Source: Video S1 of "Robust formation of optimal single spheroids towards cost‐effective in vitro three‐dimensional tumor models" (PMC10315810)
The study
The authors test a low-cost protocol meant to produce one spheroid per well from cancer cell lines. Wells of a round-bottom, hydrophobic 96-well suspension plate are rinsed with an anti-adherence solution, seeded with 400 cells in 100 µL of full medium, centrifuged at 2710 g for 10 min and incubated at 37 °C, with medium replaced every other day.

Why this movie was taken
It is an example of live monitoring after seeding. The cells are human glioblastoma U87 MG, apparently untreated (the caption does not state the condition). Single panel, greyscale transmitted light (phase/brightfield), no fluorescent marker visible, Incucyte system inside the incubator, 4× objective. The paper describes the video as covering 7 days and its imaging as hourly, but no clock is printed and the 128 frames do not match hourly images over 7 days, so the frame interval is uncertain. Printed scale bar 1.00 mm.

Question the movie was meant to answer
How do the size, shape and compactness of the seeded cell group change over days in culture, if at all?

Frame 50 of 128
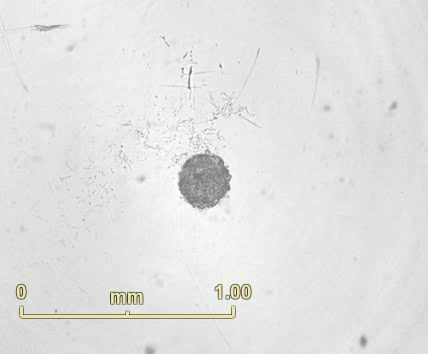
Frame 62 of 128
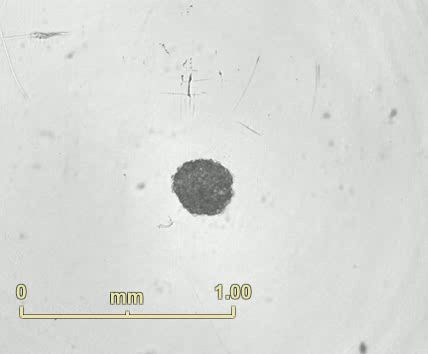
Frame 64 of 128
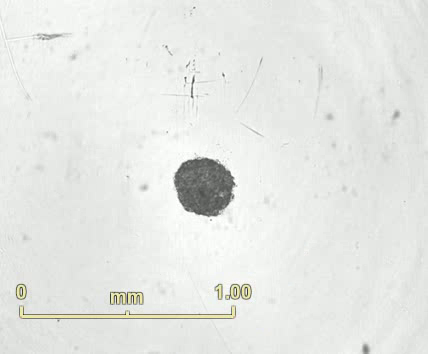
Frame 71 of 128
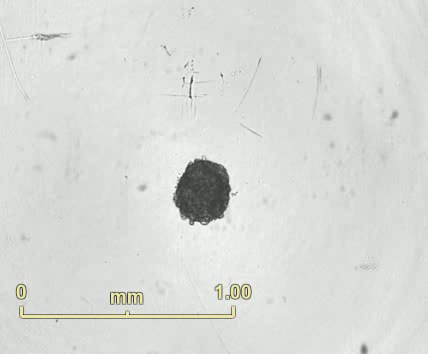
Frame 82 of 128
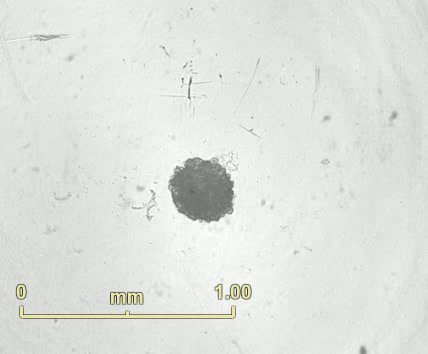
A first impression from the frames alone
The rim changes from smooth to beaded with rounded surface cells, and focus alone does not explain it. Seen: frames 44, 65, 73, 76, 80 and 83 share an unusual focus, in which the fine scratches above the spheroid wash out and the long scratches turn pale. At this focus frame 44 has an almost smooth rim, frame 65 has small bright-centred beads, and frames 73-83 have large loop-like beads round most of the edge. The notes mostly treated bead visibility as a focus effect, but this near-matched comparison suggests a real change in the surface layer while the body stayed whole. Inference: surface cells may lose tight contact, round for division, bleb or die, perhaps as surface tension weakens or crowding pushes cells outward. Established: cells round up in mitosis and in early death, so shape alone cannot separate these.

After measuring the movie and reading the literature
Tumour ball's smooth edge turns bumpy mid-culture
In one brain-tumour cell ball, round cell-sized bumps stick out further from the edge in the second half of the movie than just before; focus decides how bright they look but probably not whether they are there, their cause is untested, and the paper's own figures already show similar rounded rim cells.

What decides the cause is missing: there is no z-stack, viability or division marker, second movie or log of medium changes. The claim is therefore about one spheroid's shape.

A U87 glioblastoma spheroid with a fairly smooth edge acquires larger round projections about halfway through. Plate scratches record focus independently of the cells. At the same washed-out focus, all 11 late frames (72-81, 83) have greater edge protrusion than all 4 early frames (44, 61, 65, 68): 3.3-7.1 px against 2.1-2.8 px. Frames 68, 72 and 76 also share one diameter. Median roughness rises in three of three focus classes, although these are correlated frames. In 8 of 13 consecutive late pairs the rim pattern is recognisable above the null maximum, once after a 100 degree turn; 4 pairs show no match. The bumps therefore behave largely as attached objects.

Several measurements narrow this. Nine of 11, not all, late frames are rougher than the roughest early one. Frame 69, before the change, already has a protrusion of 4.3 px and differs in focus from 68, so focus or one bump can shift the measure greatly. Bump number and bright-rim fraction do not rise until 77; frames 72-76 have fewer, larger projections on part of the edge. Early frames are not bead-free. Roughness was high during first compaction and eases again at 103-115. Bright bead centres are a focus effect. Scratches mark the well bottom, not the equator, so a lifted or tilted spheroid remains possible.

The most likely identity is rounded, loosely held living rim cells. The graphical abstract and Fig. S2 show round CFSE-bright cells there, day-7 histology shows loose edge cells, and the day-5 U87 still is beaded. These are other spheroids, and CFSE does not prove viability. Mass mitosis is unlikely given persistence; death of some cells cannot be excluded.

The two steps coincide with darkening and reduced roundness at 70-71, and with an 11% widening at 76-77 that relaxes by 85 as shading changes. Handling or medium replacement is a plausible inference; rolling is a rival. Weakened surface tension is untested.

The text does not report the transition, but the source's figures show its end state. Nearest paper: the source itself. What is new is timing with a focus control in one well, whose final size of about 320 um is far below the stated 847 um. This is real but ordinary.

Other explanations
1. Focus alone (about 12%). For: bright centres come and go between adjacent frames; 68 to 69 raises protrusion 2.82 to 4.28 with a focus change; scratches fix focus at the well bottom, not the equator. Against: 11 of 11 late against 4 early at matched focus; roughness rises in 3 of 3 focus classes; loops also visible at ordinary focus in 71, 82, 88, 103. A z-stack would decide and does not exist.
2. Mitotic rounding as main cause (under 10%). For: rim proliferation is expected. Against: rim patterns persist in 8 of 13 consecutive pairs, at roughly 1.3 h each if 128 frames span 7 days. Interval uncertain, four pairs do not match, and single beads could still be mitotic.
3. Dying or blebbing surface cells (about 20-25%). For: diameter nearly flat from 57 to 76 (58.8 to 61.5 px), dark body, a detached round body at 74. Against: Cytotox-positive cells lie in the core in the paper, in other spheroids. Untested here.
4. Rolling to another face, or tilting (about 15% contribution). For: no rim match across 70-71 (0.22) or 76-77 (0.17), with shape change. Against: roughness stays raised over about 30 frames and several turns.
5. Lower adhesion or surface tension: untested. ZO-1 and E-cadherin loss is whole-lysate at day 15, not rim-specific.

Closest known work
Nearest, opened: PMC10315810 (source). Same line and protocol; stills at days 5, 7 and 10 show beaded or rounded rim cells. New here is only the within-well timing and focus-matched comparison, in one spheroid. Also opened, keyword passages only: PMC11688379 (glioma lines including U87 in ULA plates; living outer layer and dead core; no rim beading in passages); PMC11407497 (U87 spheroids compact and round, volume growth; no beading transition in passages); PMC1420330 (BMG-1 glioma spheroids, disintegration after 28 days; different line, no rim time course in passages). Abstract only: PMC9910650 (vimentin-positive surface cells begin infiltration in an invasion assay) and PMC6137025 (ovarian multicellular detachment). The search was limited to open PMC titles and abstracts, so absence is weak evidence.

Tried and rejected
LoG blob counting in the rim did not separate early (45-57) from late (38-71) A frames, so outline shape was used instead. Fixed-prominence bump counts do not rise at 71-76 (4.2 vs 4.1 before) and do rise at 77-84 (7.0); the first step is therefore larger, not more numerous, projections. Pattern matching failed across 70-71, 73-74, 76-77, 77-78 and 78-79, and over longer gaps 78-81 and 78-83, so beads could not be followed individually throughout. Timing of medium changes could not be established. Frame 128 nearly duplicates 127 (difference 0.17).

